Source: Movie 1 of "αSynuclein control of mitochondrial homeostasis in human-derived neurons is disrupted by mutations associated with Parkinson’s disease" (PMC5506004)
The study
The authors differentiate human embryonic stem cells into neurons, overexpress wild-type alpha-synuclein or the Parkinson's disease variants A30P or A53T, and examine the transport and shape of mitochondria in axons.

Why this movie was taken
It is the control in a set of four movies, the others showing neurons expressing the wild-type, A30P or A53T protein. The neurons here were transfected with mCherry instead of alpha-synuclein, together with mito-GFP, a GFP carrying a mitochondrial targeting sequence. Only the mito-GFP signal appears to be displayed, as dark marks on a white background; the axon itself is not separately marked. Single panel, one frame every 3 s for 150 s; the printed clock runs from 00:00 to 02:30 (min:s). Scale bar (black, lower right) 10 µm. Such movies were turned into kymographs to track mitochondria. Neither the caption nor a label says which side of the frame is toward the cell body.

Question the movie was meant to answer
In a control axon, which mitochondria move or stay in place, in which direction, and how far and how fast?

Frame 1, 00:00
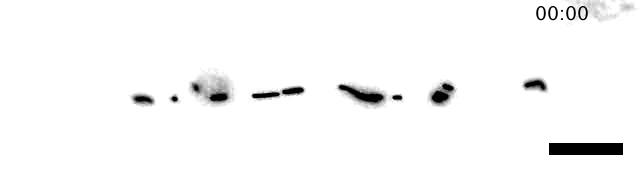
A human stem cell-derived neuron has spread its mitochondria along one axon, where they supply ATP and buffer calcium far from the cell body. In axons generally, microtubules lie with their plus ends outward. Kinesin-1, coupled through Miro and TRAK adaptors, carries mitochondria away from the soma, and dynein carries them back. Many mitochondria stay parked, held by anchors such as syntaphilin or halted where calcium or energy demand is high. Here mCherry replaces alpha-synuclein, so the movie should give the baseline balance of moving and parked organelles against which the wild-type, A30P and A53T proteins are compared.

At the start, mito-GFP marks about ten separate mitochondria or tight groups strung in single file over roughly 55 µm, so the unlabelled axon can be inferred from their alignment. Most are rods about 2–4 µm long. One longer profile of about 6 µm could be a single mitochondrion or overlapping ones, and two small ones are about 1 µm. Two rods lie nearly end to end, with a narrow gap that suggests separate organelles. The diffuse signal around one group may be a swelling of the axon or out-of-focus mito-GFP. A single frame cannot show which mitochondria are moving, and without the soma's position, directions cannot yet be called anterograde or retrograde.

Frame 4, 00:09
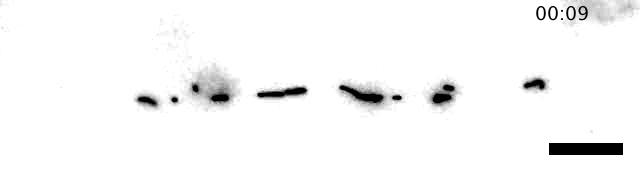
One mitochondrion makes a short run and then partly reverses, while most of the axon's mitochondria stay parked. The longer rod of the end-to-end pair advances about 1 µm in the first 3 s (roughly 0.3 µm/s), closing the gap to its neighbour, and gains another 0.4 µm by 00:06. By 00:09 it has slipped back about 0.7 µm, and a notch again separates two rods of near-original length. That favours transient contact or overlap over lasting fusion, since fused mitochondria should move as one, though a brief exchange of contents cannot be excluded. The speed fits motor-driven transport; the reversal could reflect opposing kinesin and dynein, or elastic recoil against a tether.

The mitochondrion at the end of the row nearest this pair creeps about 0.6 µm in the same direction as the initial run. The tiny punctum beside it stays put, so field drift cannot explain this. Whether that direction is anterograde remains unknown.

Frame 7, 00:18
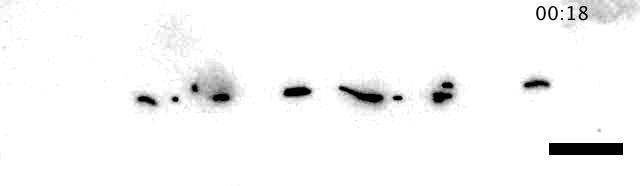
The longer rod of the end-to-end pair now makes a sustained run past its stationary neighbour. It pauses until 00:12, then its rear end advances about 1.6 µm by 00:15 and another 1.8 µm by 00:18 (roughly 0.5–0.6 µm/s), a speed typical of motor-driven axonal transport. The pair shortens from nearly 7 µm to under 4 µm and looks thicker, about the length of the moving rod alone, with its front probably just emerging beyond the neighbour. This is best explained by a mitochondrion sliding alongside a parked one, perhaps on another microtubule, rather than by contraction or end-to-end fusion. The run continues its initial direction, so the earlier slip was only a brief setback.

The isolated mitochondrion at the far end of the row moves back about 0.7 µm, then returns over 6 s as its hooked end straightens, suggesting opposing pulls or a flexible tether without net transport. The earlier creeping rod has stopped, and the others remain parked.

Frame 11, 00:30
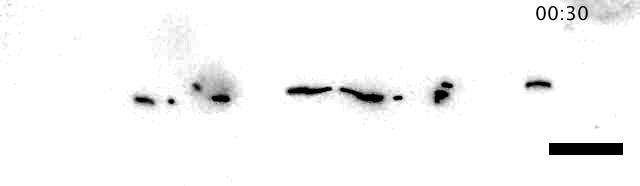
The mobile mitochondrion pauses beside its parked neighbour, then its leading end runs on. Until 00:21 the pair stays compact, at just under 4 µm. The front then advances about 1.7 µm by 00:24 (nearly 0.6 µm/s), but only 0.8 and 0.4 µm over the next two intervals, while the rear shifts about 0.5 µm. By 00:30 the pair is about 6 µm long and thinner, as expected if two overlapping organelles are sliding apart with their order swapped, and this supports overtaking. However, no notch separates them, so a fused or tethered mitochondrion with motors drawing out its front remains possible. The slowdown could reflect such a tether or fewer engaged motors. A gap of about 1 µm still separates the front from the long, stationary mitochondrion ahead.

At the near end of the row, the tiny punctum creeps about 0.6 µm the opposite way, and the end rod also retreats slightly, so their drift is local. One member of the close pair beyond the long mitochondrion becomes more compact, perhaps by turning, without clear net travel.

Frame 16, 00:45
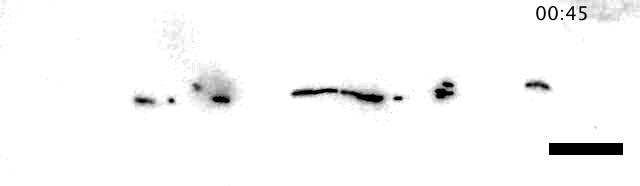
The mobile mitochondrion and the neighbour it slid past now shift together toward the long mitochondrion ahead. The joined profile rests until 00:36, then moves about 0.6 µm in one 3 s interval (roughly 0.2 µm/s) and only about 0.2 µm more by 00:45. Its rear and front advance equally, so it keeps its length of about 6 µm. The rear part is the thicker and the front part the thinner, the reverse of the pair's order at the start, which supports overtaking: the slender, longer rod now leads and the stouter neighbour trails. Their shared step comes after that exchange and suggests that they are tethered or briefly joined, one perhaps towing the other, or that both are pulled along the same track. A faint waist between them favours two organelles over stable fusion, without excluding it.

The long mitochondrion's near end stays put, so the gap narrows from about 1 µm to 0.3–0.4 µm without visible merging. In the close pair beyond, the lower mitochondrion gradually flattens into a short rod along the axon, probably by turning or reshaping in place. The others remain essentially parked.

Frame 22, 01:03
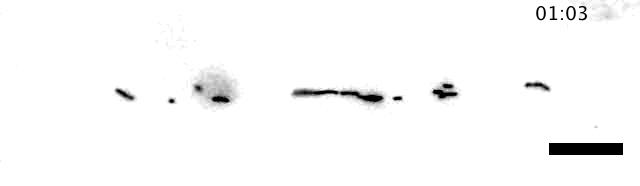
The mitochondrion at the end of the row, the one that crept earlier, has suddenly set off along the axon. It stays put until 01:00, then moves about 2.7 µm by 01:03, averaging at least 0.9 µm/s. The tiny punctum beside it does not move, so this is transport rather than drift. Release from an anchor or newly engaged motors probably started the run, and the mitochondrion's tilt suggests it is following a bend in the axon. It travels opposite to the pair's earlier run; if both ride uniformly oriented axonal microtubules, one used kinesin and the other dynein, though which is which remains unknown.

In the joined profile, a notch sharpens by 00:57. The leading rod then slips back about 1.2 µm by 01:00 over its trailing neighbour, so their overlap thickens and darkens, and it re-extends by 01:03 while the rear stays fixed. This independent sliding is further evidence that the two are overlapping organelles rather than one stably fused mitochondrion. Motor reversal or an elastic tether could each cause the quick back-and-forth. The others remain parked.

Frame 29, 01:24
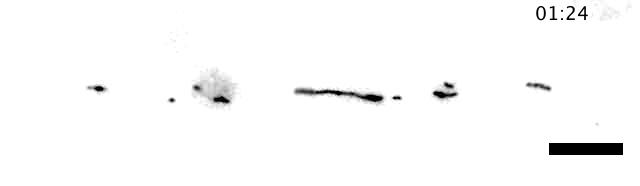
The mitochondrion at the end of the row keeps running away from its neighbours, then slows almost to a stop. It covers about 1.4 µm in the first 3 s (nearly 0.5 µm/s), then moves in uneven steps of 0.4 and 0.7 µm. Over the last 6 s its body shifts only about 0.2 µm, which brings the run to roughly 6 µm since 01:00. As it slows, it swings from tilted to level, which supports the bend in the axon suggested earlier. Its body then becomes compact, with a thin tip pointing ahead. Motors may be drawing out the front while the body meets drag or an anchor, though turning or a focus change could look similar. Its steady direction suggests little effective opposition from the other motor type.

The front of the joined profile closes its remaining gap to the long mitochondrion between 01:12 and 01:18, and they still touch at 01:24. This could be docking, overlap or early fusion; shared mito-GFP outlines cannot show whether membranes or contents have joined. The other mitochondria make no clear net progress.

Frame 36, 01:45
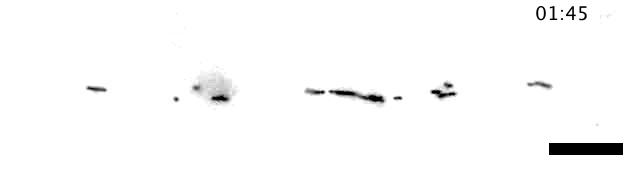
The leading rod of the pair slides on alongside the thin end of the long mitochondrion and leaves its trailing neighbour behind. The pair's rear first advances about 0.9 µm by 01:27 (0.3 µm/s) and 0.1–0.3 µm more by 01:30, while the far end of the long mitochondrion stays fixed. A darker stretch, where mito-GFP from two organelles adds up, spreads about 2 µm along the long mitochondrion by 01:45. Side-by-side overlap explains this better than pulling on the long mitochondrion. The trailing rod then rests as the waist sharpens, and by 01:45 a clear gap of about 0.6 µm leaves a rod roughly 2.5 µm long. Two separate organelles releasing a contact or tether explains this best, given their earlier independent sliding, but fission after a brief fusion remains possible.

The mitochondrion that ran off the end of the row makes a further excursion: it moves outward about 1.4 µm by 01:33, the last 0.7 µm in 3 s, then returns about 1.1 µm by 01:45. Motor reversal or recoil against a tether could produce such a return. The tiny punctum shifts about 0.5 µm inward at the end. In the close pair, the lower profile becomes stepped without net travel, perhaps bending or revealing two overlapping organelles.

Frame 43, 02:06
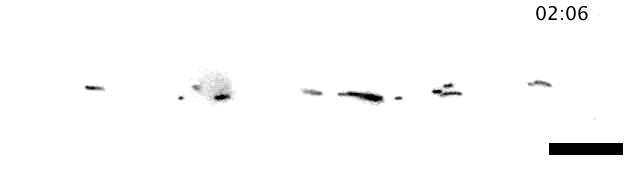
Freed from its trailing neighbour, the middle mitochondrion slides farther along the long one ahead. Its rear advances roughly 1 µm by 01:51, rests until 02:03, then moves about 1 µm more by 02:06 (0.3–0.4 µm/s). As it leaves, a thin, paler stretch appears behind it. This stretch begins where the long mitochondrion's own thin end has lain since the start, so it is probably that parked organelle being uncovered rather than a tail of the moving one. The long mitochondrion's far end stays fixed, so the chain shortens from about 7.3 to 6.1 µm as the moving rod comes to lie wholly within the parked one's length. This supports side-by-side overlap over end-to-end fusion, though one fused organelle reshaping cannot be ruled out. The trailing rod is not pulled along and slips back about 0.3–0.4 µm late on, leaving a 2 µm gap that supports full release.

The mitochondrion beyond the end of the row makes another excursion: between 01:54 and 02:03 it compacts and runs outward about 2 µm, most of it in the first 3 s (0.5 µm/s), then returns about 1.5 µm by 02:06 at a similar speed. Motor reversal or tether recoil could explain the small net travel. The tiny punctum creeps another 0.6 µm inward, and the close pair's lower profile now looks like two overlapping organelles.

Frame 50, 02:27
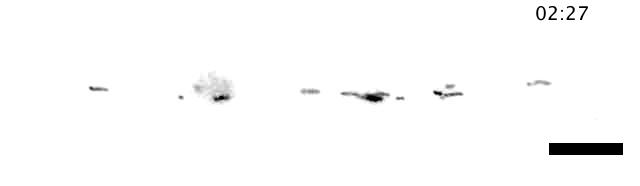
The middle mitochondrion is probably now passing the long one: its slender front end emerges beyond the thick far end of that parked organelle. Its rear moves farther off the long mitochondrion's thin end by 02:09, and in the same frame a thin prong separates from the edge of the dense body. The prong extends about 0.4 µm beyond it by 02:18, nearly pauses, then reaches 0.8–0.9 µm by 02:27. Meanwhile the long mitochondrion recovers the outline it had at the start, a thin near end leading into a dense far body, with both ends shifting by less than 0.4 µm. Two organelles sliding side by side explain this better than fusion, but while they overlap, the prong could still be a part drawn out of the long mitochondrion. Extension this slow and stepwise suggests motors working against drag or a tether.

The trailing rod slips back another 0.4 µm or so, consistent with lasting release. The mitochondrion beyond the end of the row creeps about 0.6 µm back toward its neighbours, much slower than its earlier runs. The rest remain parked, leaving this axon with brief, local, bidirectional movements among mostly stationary mitochondria.

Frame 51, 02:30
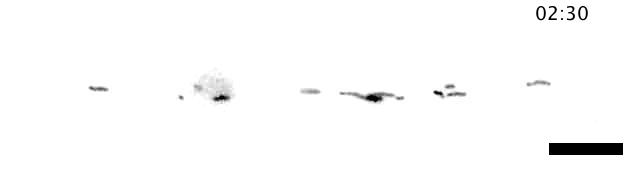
The slender mitochondrial end keeps extending past the dense body, now faster than before. Its tip advances about 0.6 µm in 3 s (roughly 0.2 µm/s) to about 1.5 µm beyond the dense edge, nearly reaching the small stationary mitochondrion ahead. It now looks like a separate thin rod arching alongside the dense body, of roughly the 3.5–4 µm length expected for the sliding mitochondrion. The long mitochondrion's thin near end and dense far body both stay where they were at the start. This supports one whole mitochondrion overtaking a parked one. The rod's rear is still hidden against the dense body, so a branch drawn out of the long mitochondrion cannot be fully excluded.

In the close pair, the lower profile comes apart: its rod slides about 0.4 µm away from the dark, stationary partner, both ends moving together, and opens a clear gap. Shared movement of both ends supports two overlapping organelles parting, although fission cannot be excluded.

The others hold still. This control axon therefore keeps most mitochondria parked, with intermittent bidirectional runs whose anterograde or retrograde identity remains unknown.

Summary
This axon shows the usual economy of mitochondrial transport: most organelles stay where they can supply ATP and buffer calcium, and a few make motor-driven runs. In axons generally, kinesin and dynein work against anchors and each other. From 00:00 to 00:30, the slender rod of a neighbouring pair slides past its stouter partner; by 00:45 both shift toward the long parked mitochondrion. At 01:00–01:24, the end-of-row mitochondrion runs about 6 µm the opposite way, then makes two out-and-back excursions. The slender rod slides on alongside the long mitochondrion, leaves its partner behind by 01:45, and emerges beyond the long one's far end by 02:30. The long mitochondrion keeps its ends throughout: the thin piece left behind at 02:06–02:30 lies where its own thin end lay at 00:00. So the most likely reading is one mitochondrion overtaking two others. The remaining mitochondria mostly reshape or shift by roughly 1 µm. The mito-GFP signal fades more than twofold during the movie, so thinning alone is not evidence of a change in shape.

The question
The movie answers it partly. Of about ten mitochondria, three travel clearly. The end-of-row mitochondrion stays until 01:00, reaches about 8.5 µm out at 02:03 and ends about 6 µm out (compare 00:00, 01:03 and 02:30), averaging at least 0.9 µm/s in its fastest interval. The paired rods move oppositely. If the final prong is the slender rod, as its length and path suggest, that rod nets about 15 µm, in steps of 0.2–0.6 µm/s separated by pauses (about 0.1 µm/s overall); its stouter partner nets about 2.5 µm. The tiny punctum creeps about 1 µm inward; the others mostly stay. Anterograde and retrograde cannot be assigned without the soma's position, and one short axon cannot define the control population.

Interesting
First, the moving mitochondrion makes prolonged contact with two others (00:18–01:42 and 01:18–02:30) yet slides separately. Contacts could be chance overlap, tethering or brief fusion that exchanges contents. In fly larval axons, stationary mitochondria regularly fuse with passing ones, at a combined fusion and fission rate of about 0.05 per mitochondrion per minute (PMC4705540), so an event here is plausible. I am fairly confident of separate sliding, but not of exchange. Photoactivating matrix GFP in one rod and labelling outer membranes in another colour would test this.

Second, the end-of-row mitochondrion runs out and returns at 01:24–01:45 and again, faster, at 01:54–02:06, and the isolated one at the far end swings briefly inward and back at 00:09–00:18. The displacements are clear, but the cause is not: motor reversal or recoil of an elastic tether. Faster imaging with acute dynein inhibition, or syntaphilin depletion, could separate them.

Third, the lower member of the close pair changes from a compact body (00:00) to two separate rods (02:30). Overlapping organelles parting seems more likely than fission, with moderate confidence, because one rod shifts as a whole. Super-resolution imaging of the membranes with labelled Drp1 would distinguish them.

